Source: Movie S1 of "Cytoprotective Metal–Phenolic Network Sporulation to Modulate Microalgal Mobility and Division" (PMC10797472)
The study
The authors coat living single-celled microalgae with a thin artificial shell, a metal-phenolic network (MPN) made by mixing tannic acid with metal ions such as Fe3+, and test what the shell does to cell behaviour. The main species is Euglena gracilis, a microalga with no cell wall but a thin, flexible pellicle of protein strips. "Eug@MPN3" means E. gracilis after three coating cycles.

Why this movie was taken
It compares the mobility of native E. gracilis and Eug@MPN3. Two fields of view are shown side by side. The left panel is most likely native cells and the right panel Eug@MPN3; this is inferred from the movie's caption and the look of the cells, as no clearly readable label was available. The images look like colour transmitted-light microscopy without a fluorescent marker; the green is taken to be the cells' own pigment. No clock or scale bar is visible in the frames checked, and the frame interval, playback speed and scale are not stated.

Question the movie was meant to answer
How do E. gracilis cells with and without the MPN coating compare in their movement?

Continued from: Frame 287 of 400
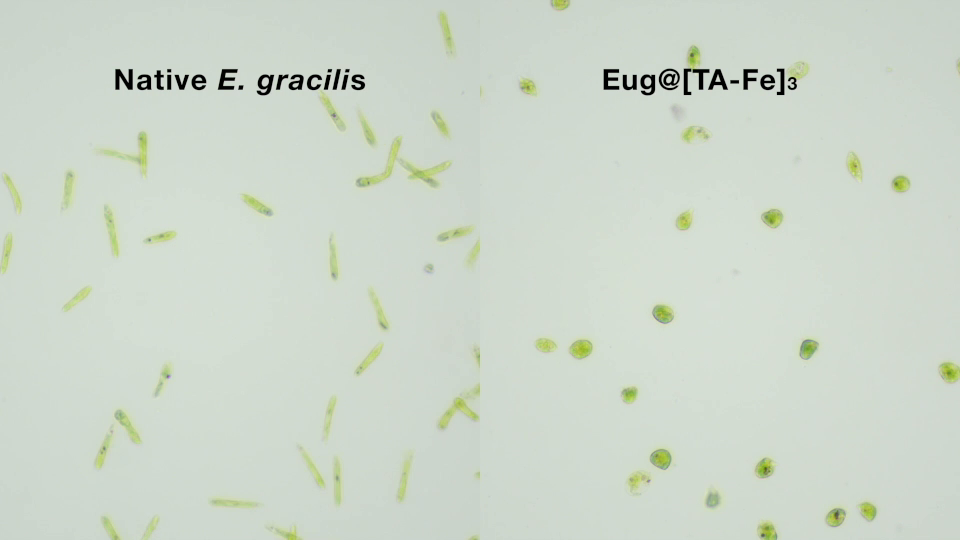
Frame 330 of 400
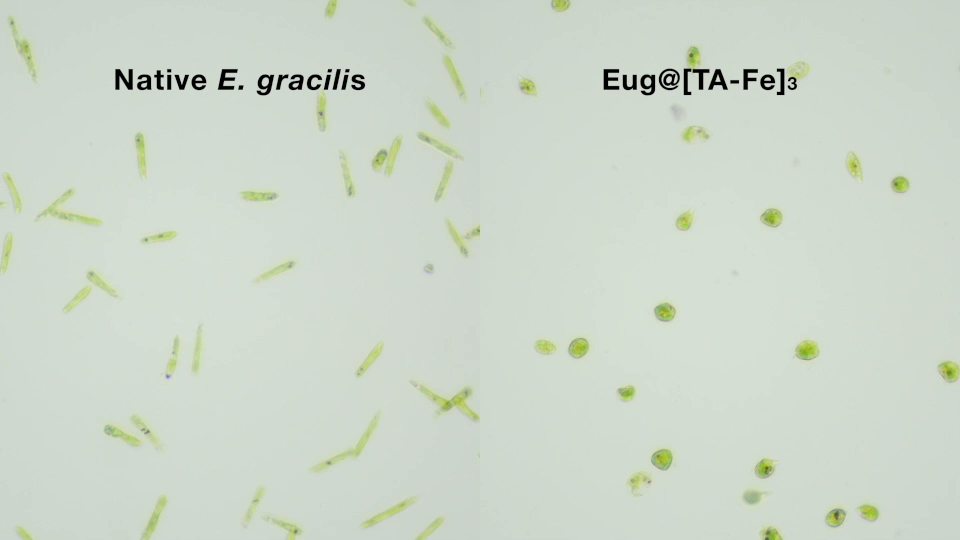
The native cells' flagella still combine thrust with turning torque. Of the two dark-tipped rods that met in the open centre, one advances about two to three body lengths while swinging from side to side. The other turns through roughly half a revolution, then apparently swings partly back, drifting less than a body length the opposite way, which argues against flow. The faster rod moves with its pale end leading, so its dark spot either marks the rear rather than an eyespot, or the cell is backing up. Near the upper border, the compact cell folds toward its upright neighbour and shortens to a dark oval, by metaboly or tilting; the neighbour stays put, again showing two cells.

Among the coated cells, the blurred one near the lower edge travels about two diameters while its neighbours hold still. Its narrow process points ahead and swings from side to side, and a faint suspended speck elsewhere in the field barely moves, so weak self-propulsion is more likely than drift, although flow at its own depth is not excluded. One neighbour extends a thin clear point without moving, and the former teardrop becomes slightly indented: coated cells can deform without travelling. Another rolls from a narrow, dark profile back to a broad one. None lengthens into a rod or swims like the native cells.

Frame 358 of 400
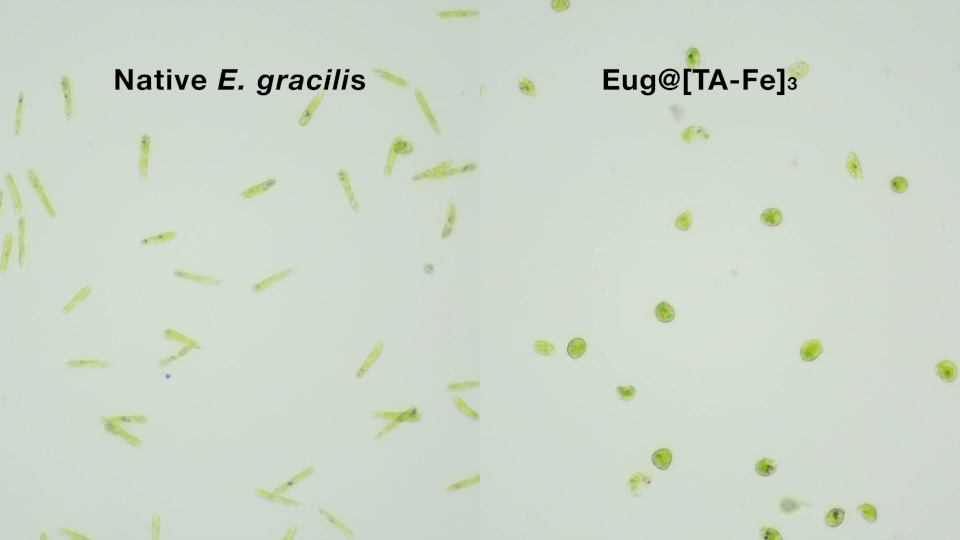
The native cells' flagella keep generating torque that can switch sign within one cell. One open-centre rod swings about 20 degrees one way, slows, then turns through roughly 200 degrees the other way. It ends at nearly its starting angle with its dark and pale ends exchanged, its centre moving less than half a body length. A second rod nearby turns about as far and then swings partly back, while a rod near the shared border apparently turns in the opposite sense. A change in beat direction probably underlies the reversals, though pinning at the glass could help. A neighbouring rod stays motionless throughout. Near the upper border, the compact cell slides onto its upright neighbour and rounds into a curled body, consistent with metaboly or tilting.

Among the coated cells, the blurred one near the lower edge advances about two more diameters, nearly half again as fast as before, with its narrow process still leading and swinging. The sustained heading, quickening and swinging point favour weak propulsion over passive drift, and they show that a rounded coated body need not be immobile. An oval neighbour rolls; the rest hold their places.

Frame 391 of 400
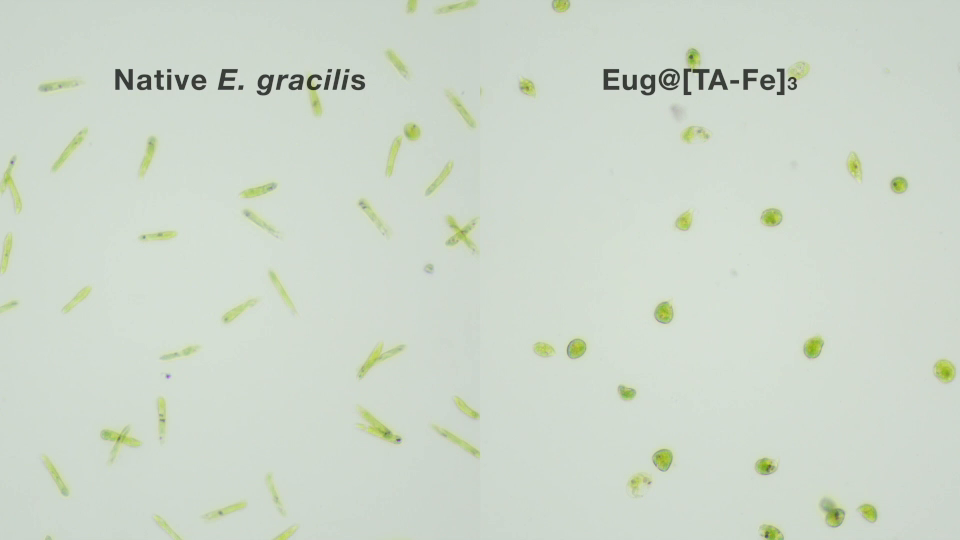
The native cells' flagella keep driving independent swimming, and some resting cells turn out to be only temporarily idle. Two rods near the upper border hold almost still for most of the interval, then turn near its end, one changing its tilt sharply, so stillness need not mean a lost flagellum. In open water, one rod glides about a body length beside a stationary neighbour and pivots there, while one of the splayed pair leaves its partner and wanders one to two body lengths. Near the upper border, the compact cell becomes nearly spherical and separates from its upright neighbour. That supports metaboly in an uncoated cell: rounding is not unique to the shell, though here it is rare. In other work, strong light and a disturbed flagellar beat can themselves turn spindles into spheres [PMC10894875].

The blurred coated cell near the lower edge moves about two more diameters and overlaps a neighbour that does not move, so they probably lie at different depths. Its leading process swings first to one side of its path and then to the other, as a weakly beating, rolling cell would do and drift would not readily explain. The other coated cells only rock, so the loss of sustained swimming persists in nearly all of them; restraint by the shell and stress remain unseparated.

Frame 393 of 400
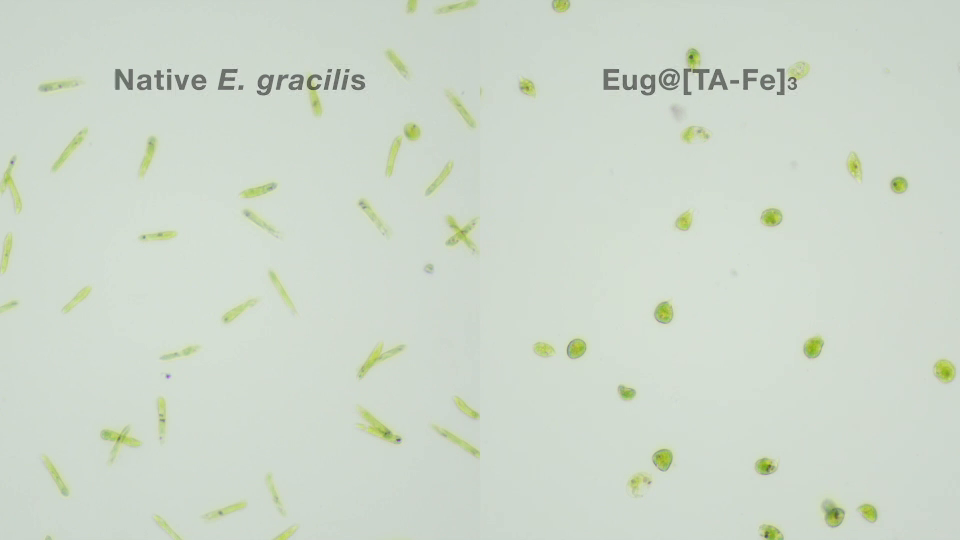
The native cells show no change: every rod, including those that were swimming or pivoting moments ago, keeps its position, angle and outline. Cells with separate flagellar drives would be unlikely to stop all at once, so this is probably another repeated image, not a shared pause in flagellar beating or a response to light.

The coated cells are nearly still too, but the blurred one closes very slightly on the neighbour it overlaps, so the coated field has advanced while the native one has not. The interval adds nothing about native motility. The earlier contrast stands: most native cells turn or swim, while most coated cells rock or creep, and the cause of their deficit remains unresolved.

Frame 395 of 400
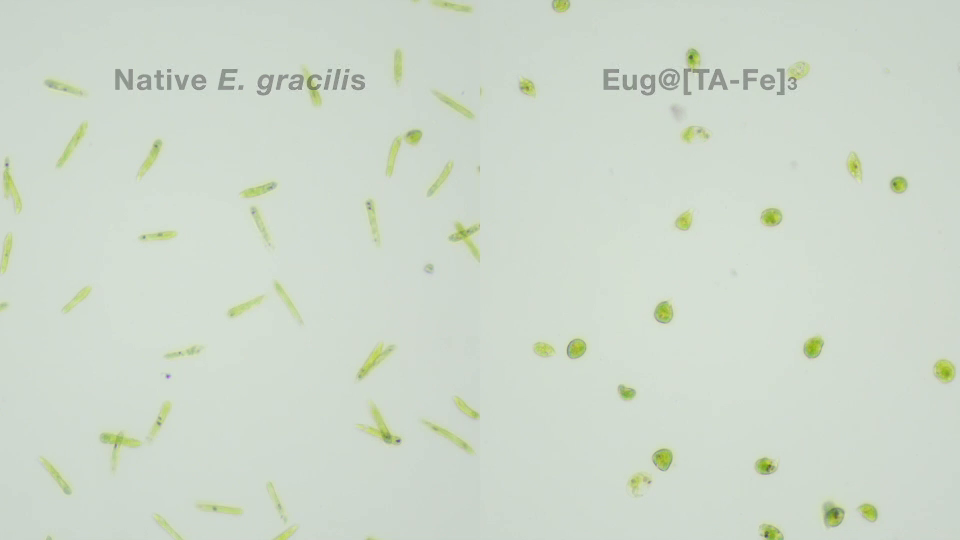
The native cells' flagella were still generating torque: their turning resumes, so the stillness just before was only a repeated image. In a single step, at least half a dozen rods turn by roughly 15-35 degrees, mostly in the same sense. They include the two dark-tipped rods in the middle of the field, which pivot near mid-body with little net movement. Others turn the opposite way or stay put, so stage rotation or flow is unlikely. The shared sense may reflect the flagellum's handed beat, although earlier reversals show the direction is not fixed. One slender rod slides about a quarter body length toward a turning neighbour. The compact cell near the upper border goes from nearly spherical to a tapered oval, by metaboly or rolling.

Over the same step most coated cells keep their positions and outlines, but the blurred one turns: its narrow process, hidden behind the neighbour, swings out beside it while its body hardly shifts. Such turning on the spot again suggests a weakly working flagellum in that one cell. The contrast in propulsion therefore holds for the rest, but its cause remains unresolved.

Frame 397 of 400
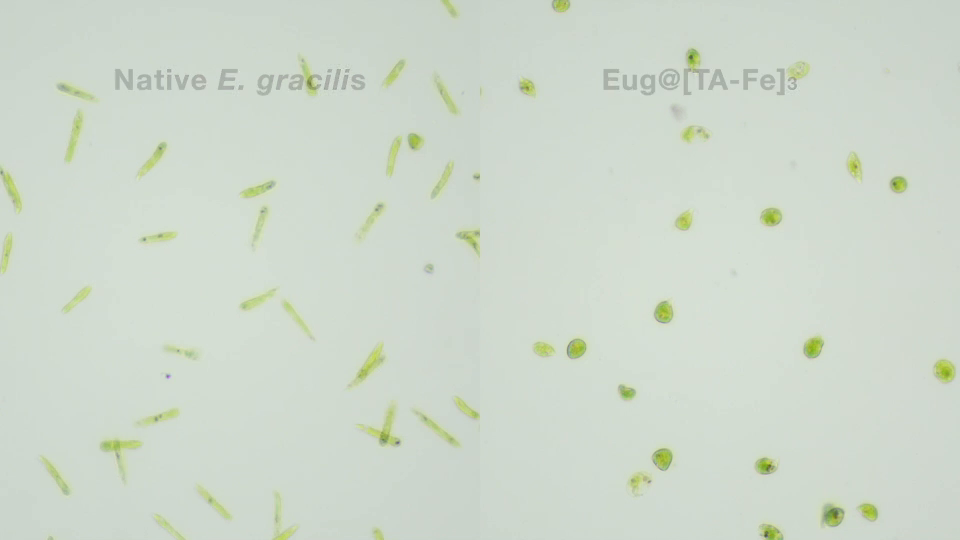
The native cells' flagella go on supplying steady torque. At least eight rods turn by about 25-45 degrees in the same sense and through successive images, so the motion is continuous turning rather than one kick. One slender rod at the far side turns the opposite way by about 20 degrees, and several others, including a rod next to a turning dark-tipped one, do not move, which again argues against flow. A shared handedness of the beat near the glass is a plausible reason for the common sense.

Of the two dark-tipped rods, the central one now sweeps its pale end while its dark end barely shifts, whereas the other still pivots nearer mid-body, so drag or attachment probably differs between cells. A slender rod slides lengthwise by roughly 40% of its length away from its neighbour, showing thrust as well as torque. The compact cell loses its taper and becomes rounder again, through metaboly or rolling.

The blurred coated cell keeps turning slowly, its narrow process swinging a little further away from the neighbour it overlaps; the other coated cells show no clear motion.

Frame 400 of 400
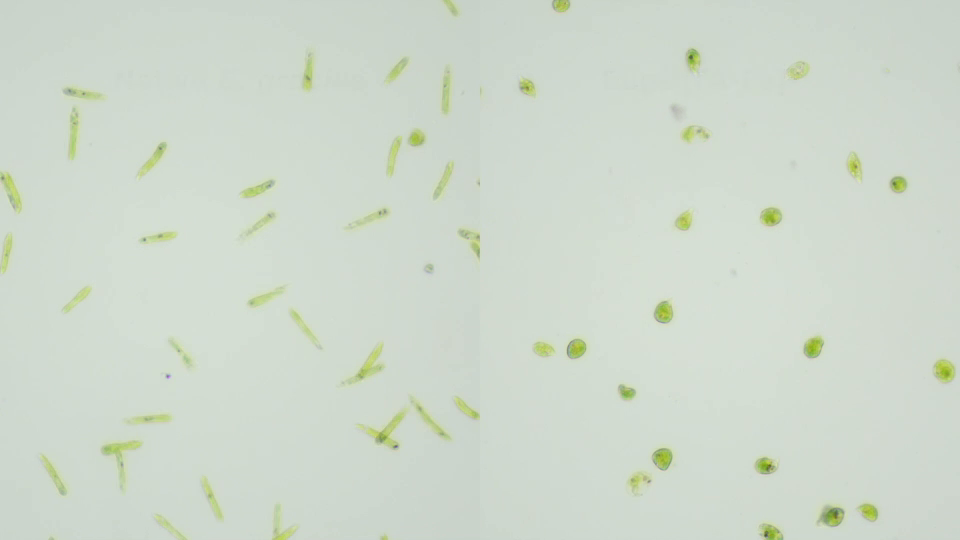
The native cells' flagella are still delivering torque as the clip ends. In one step at least eight rods turn by about 15-40 degrees in the same sense as before, while two near the lateral edge of the field turn slightly the other way and several neighbours hold still, so flow remains unlikely. Both dark-tipped rods now sweep their pale ends further than their dark ends, weakening my suggestion that they differ in drag or attachment. The slender rod slides further from its neighbour, by about a quarter of its length, and the overlapping pair splays apart.

Among the coated cells, the blurred one turns further, so its process now points back the way it came; the rest show no clear movement. Across the movie, native cells turned, swam and occasionally deformed, whereas most coated cells rocked or crept. Exceptions matter: one elongated coated cell probably swam, the blurred rounded one probably propelled itself weakly, and one oval cell lengthened and then rounded without travelling. Coating therefore goes with lost slender form and much reduced propulsion, but does not fully lock the pellicle in every cell. A flagellum restrained or lost, a pellicle stiffened by the shell, adhesion to the glass or treatment stress could each contribute, and with flagella unresolved this movie cannot separate them.

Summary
Euglena gracilis swims with one emergent flagellum, and its sliding pellicle strips allow shape change. No clock is shown, so times are frame numbers. Native cells were mostly slender rods at frame 1 and stayed so to frame 400. They first appeared to turn mainly in place (frames 1-10), but by frame 49 some also travelled along curved paths. Later rods glided two to three body lengths (frames 209, 237) and reversed their turning (255, 358); a few never moved. Neighbours moved independently, which favours separate flagellar drives over flow. A few compact native cells curled, lengthened or rounded, probably by metaboly (149-181, 391).

Coated cells were nearly all short ovals, spheres or stubby spindles from the start. One elongated cell was already moving in frames 1-11, came inward by 49, turned and left early in 99-149. One oval cell tapered from about 1.3 to 1.8 times as long as wide (1-99), with a clear tail, then became nearly round (181-237). A rounded cell left the focal plane by 99, wandered with a turning process, and travelled about six diameters between 237 and 391. The rest mainly rocked or slid about a diameter or less; none became a slender swimmer. Native stillness, as at frame 393, reflects repeated images; the coated field advances separately. Flagella were never resolved.

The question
Native cells are clearly more mobile: many turn and swim, whereas most coated cells keep their places. The area covered by cells overlaps itself by only about a fifth after 30 frames in the native field, but by about four-fifths in the coated field. Coating does not abolish movement or shape change completely: one elongated cell probably swam, one rounded cell probably propelled itself weakly, and one cell deformed in place.

The movie answers the descriptive comparison clearly, but only partly as a measurement: speed, scale, interval and replication are missing. It does not explain the deficit. Flagellar restraint or loss, pellicle stiffening, adhesion and treatment stress all remain possible. The study's other movies help a little: in the acid movie, stubby spindles barely move for about 20 seconds, then round up and writhe after HCl, and in the movie captioned as revival, slender cells swim. That fits a reversible restraint on living cells better than death, but acid is itself a stimulus, and none of these movies shows treatment without a shell.

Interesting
First, deformation and propulsion come apart. One coated oval lengthened and rounded over about 240 frames without travelling, so its shell probably yields to pellicle sliding while flagellar thrust is missing. Confidence is high for the shape change and moderate for metaboly. Label the shell fluorescently, image flagella at high speed and relate coverage to shape and swimming cell by cell.

Second, native rods pivot with little travel and can reverse their turn (255, 358). In other work, strong light makes Euglena rotate on the spot [PMC5325543]; attachment to the glass is another explanation. I am confident of the turning but unsure of its cause. Vary light intensity and wavelength, compare non-stick and deeper chambers, and track the flagellum.

Third, a coated cell near the lower edge was compact, pigmented and in focus at frames 1-49, then blurred. It changed direction, its narrow process turned, and it moved steadily past still neighbours (287-391) while a faint suspended speck barely moved and went another way. Weak self-propulsion is the better reading; its pale look is probably defocus, not pigment loss. Confidence is moderate, because flow at its depth was not measured. Use focal stacks, a viability dye and tracer beads at several depths.

